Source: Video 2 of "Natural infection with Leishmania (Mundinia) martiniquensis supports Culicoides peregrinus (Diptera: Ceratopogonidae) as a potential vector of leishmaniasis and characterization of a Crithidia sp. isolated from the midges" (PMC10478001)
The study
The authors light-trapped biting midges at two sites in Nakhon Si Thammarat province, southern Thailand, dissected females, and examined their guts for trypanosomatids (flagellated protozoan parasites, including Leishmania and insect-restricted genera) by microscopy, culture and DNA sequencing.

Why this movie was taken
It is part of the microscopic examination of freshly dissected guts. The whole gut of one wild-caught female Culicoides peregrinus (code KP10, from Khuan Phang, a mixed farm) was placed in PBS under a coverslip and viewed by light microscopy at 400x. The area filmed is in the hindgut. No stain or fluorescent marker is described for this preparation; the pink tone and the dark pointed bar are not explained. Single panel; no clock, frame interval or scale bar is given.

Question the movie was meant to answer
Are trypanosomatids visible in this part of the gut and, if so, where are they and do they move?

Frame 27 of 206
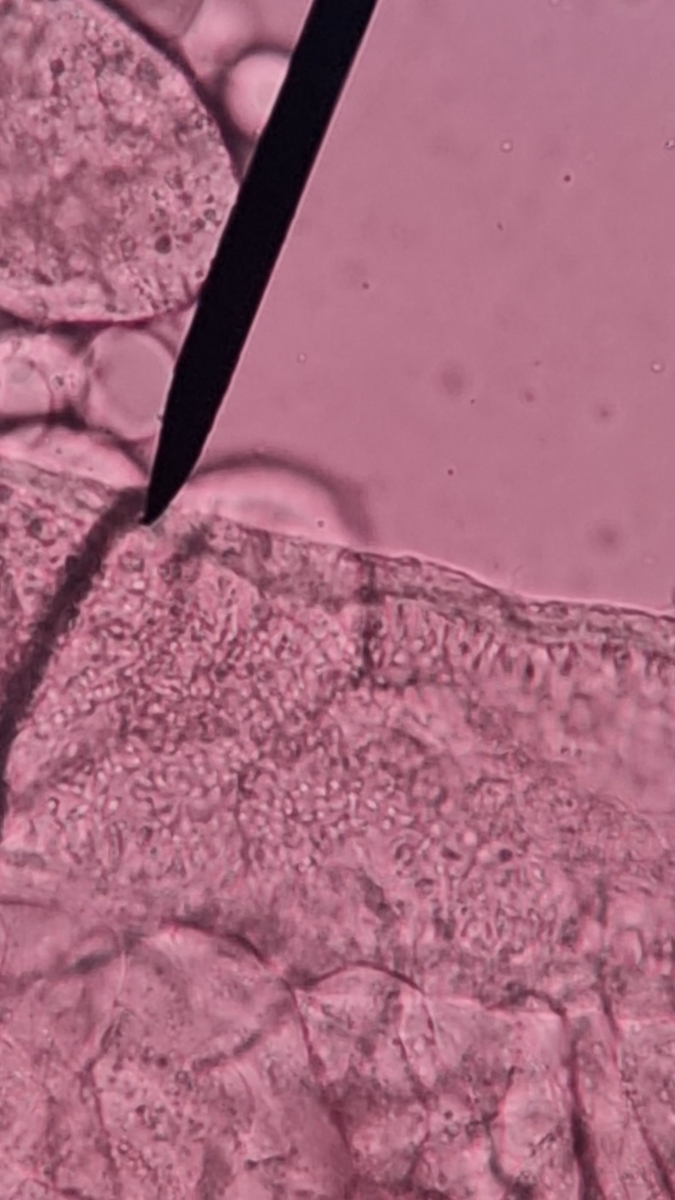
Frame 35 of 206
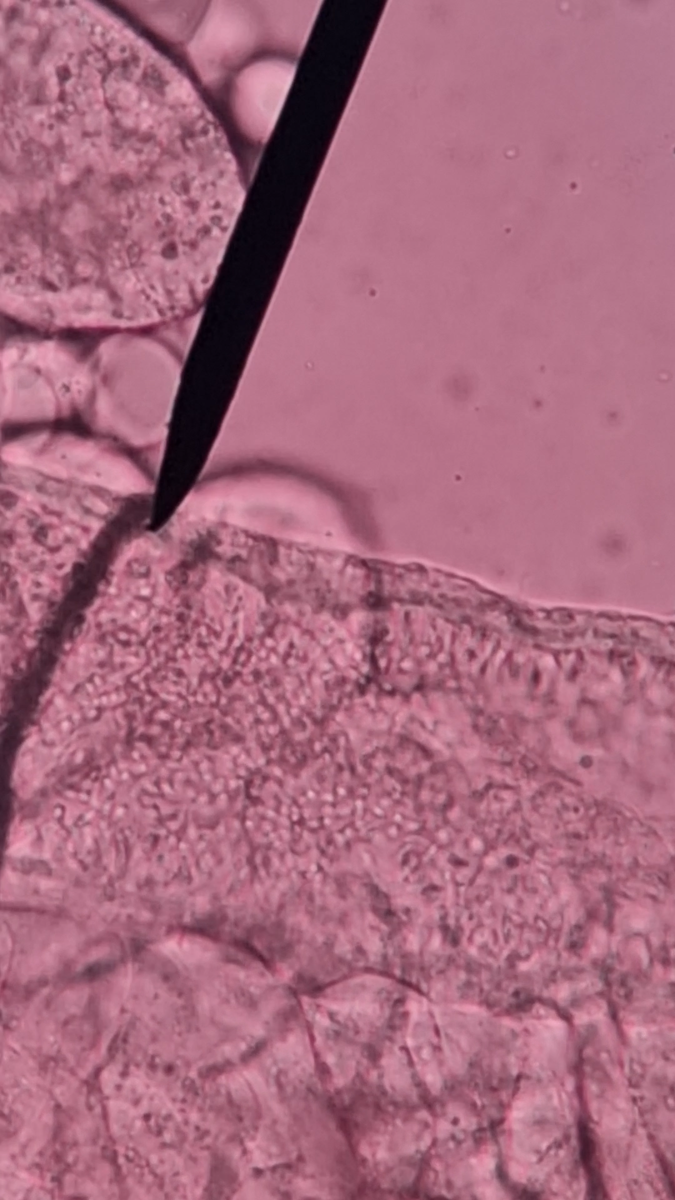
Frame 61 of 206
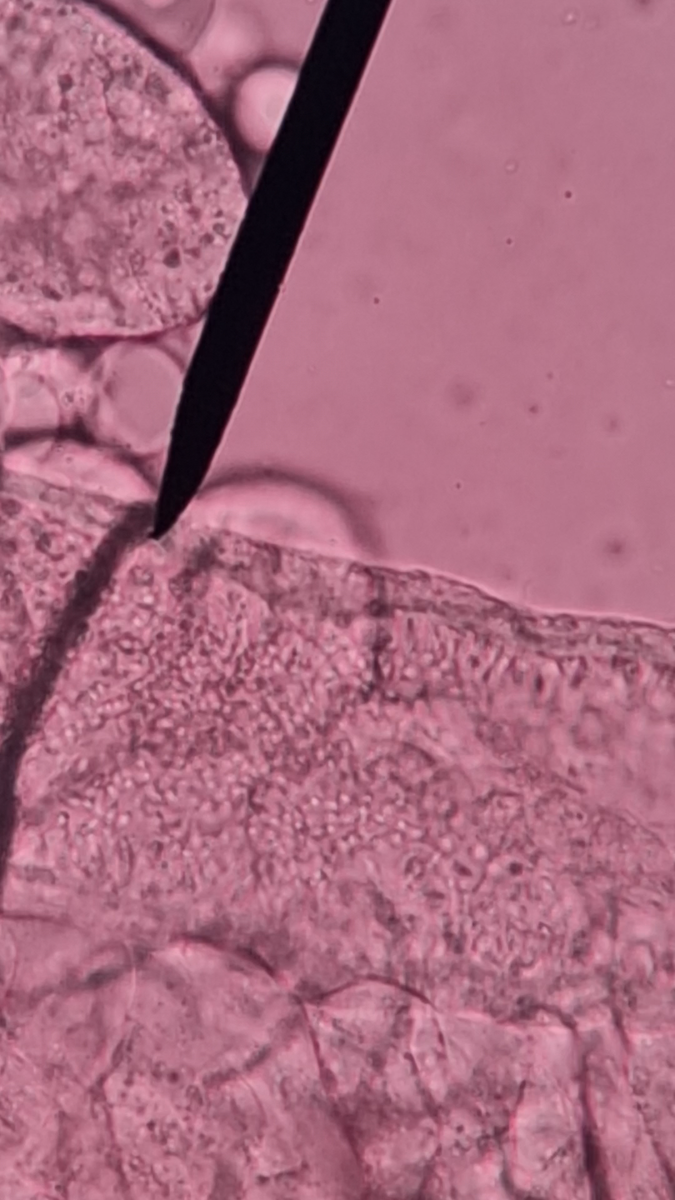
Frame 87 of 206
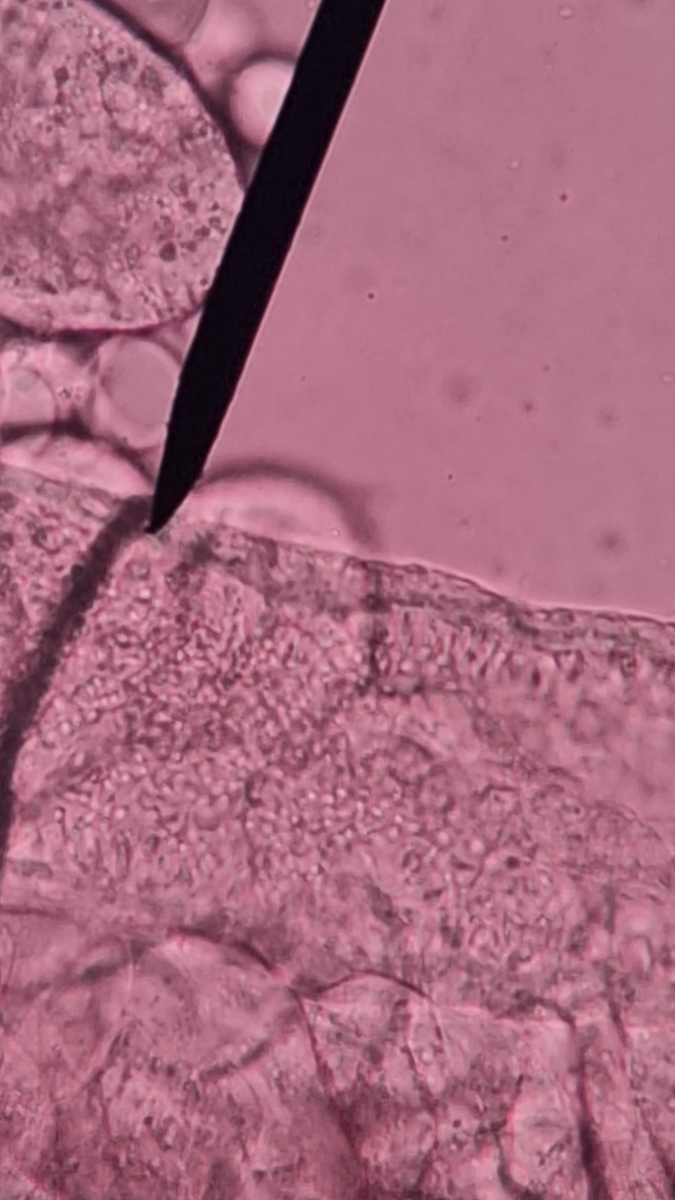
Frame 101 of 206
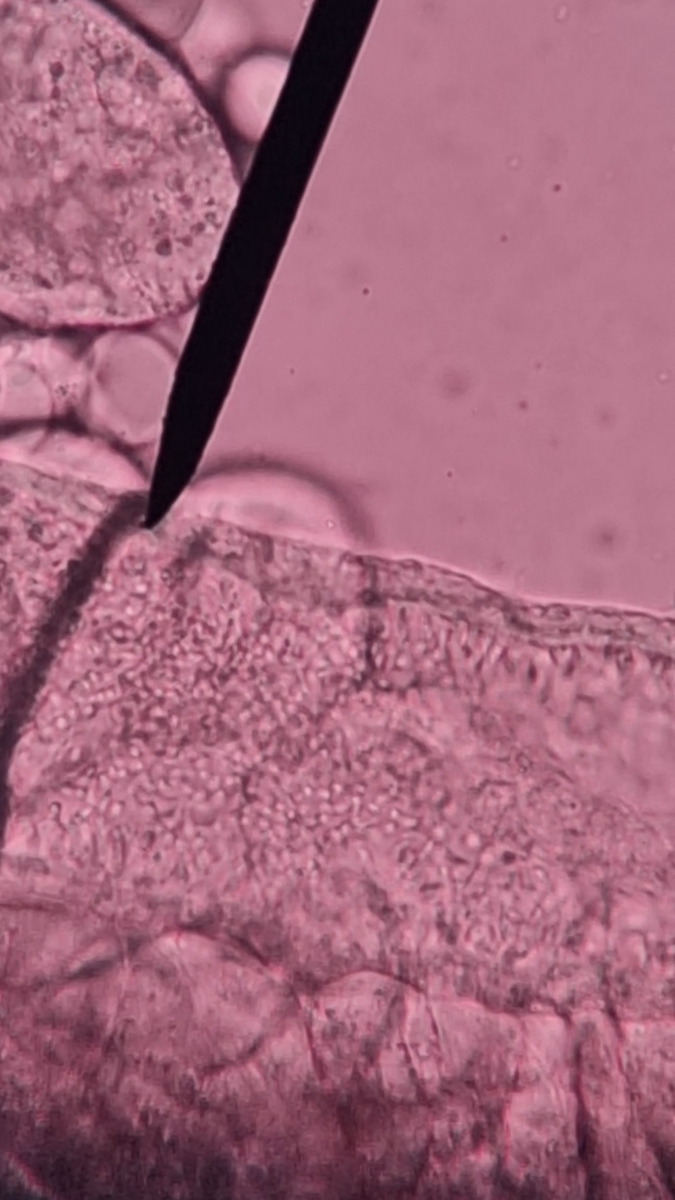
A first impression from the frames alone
Motility confined to a few asynchronous pockets within a mostly still mass of similar bodies. Seen (frame-by-frame notes; contact sheets are too coarse to show it): a few pockets repeatedly change contrast and arrangement while sharp neighbours, the wall and the neighbouring lobe do not. Pockets flare at different times, the mid-mass pocket most strongly around frames 153 to 158. No contraction or bulk flow accompanies them. Known: in other insects, trypanosomatids form attached, largely immobile hindgut layers alongside free-swimming forms. Inference: the infection may contain an attached majority and a motile minority, with pockets marking fluid gaps or places where cells divide or detach. Motile bacteria, or granular epithelium for the still part, remain alternatives.

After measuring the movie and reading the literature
Parasites squirm in few spots, rest still
In one midge hindgut packed with small grain-like bodies, presumably parasites, three tiny fixed spots squirm clearly, with no sign of moving in step, while most of the mass changes little more than nearby tissue.

What cannot be settled comes first: why most bodies are still. There is no fixed or uninfected gut, no stain for parasites, no known frame rate and only one insect.

The hindgut is filled with grain-like bodies that the authors mark as trypanosomatids, probably Crithidia. The first reader claimed that only a few pockets move, at different times, in a mostly still mass. Three of the four kinds of pocket listed are real. After removing camera drift, three spots change far more than the rest: at the edge of clear and crowded contents (0.284), mid-mass (0.134) and inward from the pointer tip (0.093). The neighbouring lobe never exceeds 0.046 and the wall 0.021. The pockets persist through both halves, the weakest fading slightly. The fourth, near the dark band, is at the noise floor.

None of the three pairs of pockets is synchronised beyond chance, though weak coupling could be missed; the mid-mass pocket does flare near frame 157. In raw crops the strongest pocket contains a slender body that becomes a dark, tailed ovoid while neighbours stay fixed. In the other two, no single body is recognisable.

'Still' needs care. Only 2 of 98 contents tiles move clearly, but 28 exceed the highest lobe tile, partly from drift and shadow. A single body quivering by a pixel would be missed.

The explanation is open. An attached or jammed majority fits the adherent, non-motile rosettes the paper shows in culture and the carpets with a few swimmers that Crithidia form in mosquitoes, the nearest published case. But attachment is not seen here. The idea that pockets mark fluid gaps suits one pocket; by texture, the other two sit in dense contents. Nothing bears on division or detachment. The foregut movie of the same insect, attributed to Leishmania, also has mostly still contents with at least two fixed interior pockets across all its frames. That fits a cause common to both regions, including dissection and coverslip effects, better than a special Crithidia life stage, but one insect cannot decide. Bacteria, abundant in smears of other midges, could account for the two weaker pockets.

The paper reports movement and marks parasites in Figure 1C; I found no statement there, in Figure 4 or in the supplement of where movement is confined. What is new is a small map of motion from one gut. Filming the same gut before and after fixation, with a kinetoplast stain, would decide between the readings.

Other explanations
1. Preparation effect: dying or quiescent cells, or flattening under the coverslip (about 35%). For: dissected gut in PBS, unknown delay, and the same layout in the foregut, attributed to a different genus. No test possible here.
2. Still texture is in important part host epithelium (about 30%, can overlap with others). For: unstained, deeper layers are plainly tissue. Against: Figure 1C labels this area as trypanosomatids, though by eye.
3. Motile bacteria (about 20% for B and C, 5% for A). For: many small rods in the smears of other midges, Figure 1D-H, and contaminated cultures. Against for A: a large tailed body. No body was resolved in B or C.
4. Registration, focus, shading or codec artefact (about 3% for A-C). Against: quiet lobe and wall, little relation to the control trace, motion at A in raw crops. It probably contributes to the weak edge and lower-left signal; codec smoothing of faint motion was not tested.
5. Contraction or bulk flow (about 2%). Against: wall at the floor, pockets not synchronised.

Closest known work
Nearest: PMC9695722 (opened at passages): Crithidia in mosquito hindguts form rosettes and carpets of attached cells; in some hosts only rare rosettes and/or a few swimming flagellates. Same: genus, dipteran hindgut, attached and swimming forms. Differs: experimental mosquitoes, no mapping of motion. Left as new: only the map, 3 fixed, unsynchronised pockets in one wild midge.
PMC5570225 (opened at passages): Trypanosoma brucei in tsetse, cells confined to a fluid-filled cavern, and clusters beside fluid spaces. Differs: species, organs; its swarms synchronise.
PMC11520290 (opened at passages): C. fasciculata switches from swimming to attached; rosettes yield attached or swimming daughters in vitro.
PMC9229786 (opened at passages): attached C. acanthocephali in honey bee hindgut.
PMC8221790 (opened at passages): Mundinia Leishmania not seen in C. sonorensis hindgut, favouring Crithidia here.
PMC12386783 (opened at passages): Crithidia brevicula in Culicoides; no live motility in passages read.

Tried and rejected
First local registration failed on a library argument, rewritten. Dark-band pocket: not found. Fluid-gap rule: failed for 2 of 3 pockets by texture. Synchrony: not detected against a circular-shift null. Sharp still/moving boundary: not supported, 28 of 98 tiles above the lobe maximum. Micron sizes: need an assumed eyepiece field and equal zoom, so none claimed. High scores in open fluid and at frame edges come from low texture, drifting particles and drift, and were excluded.

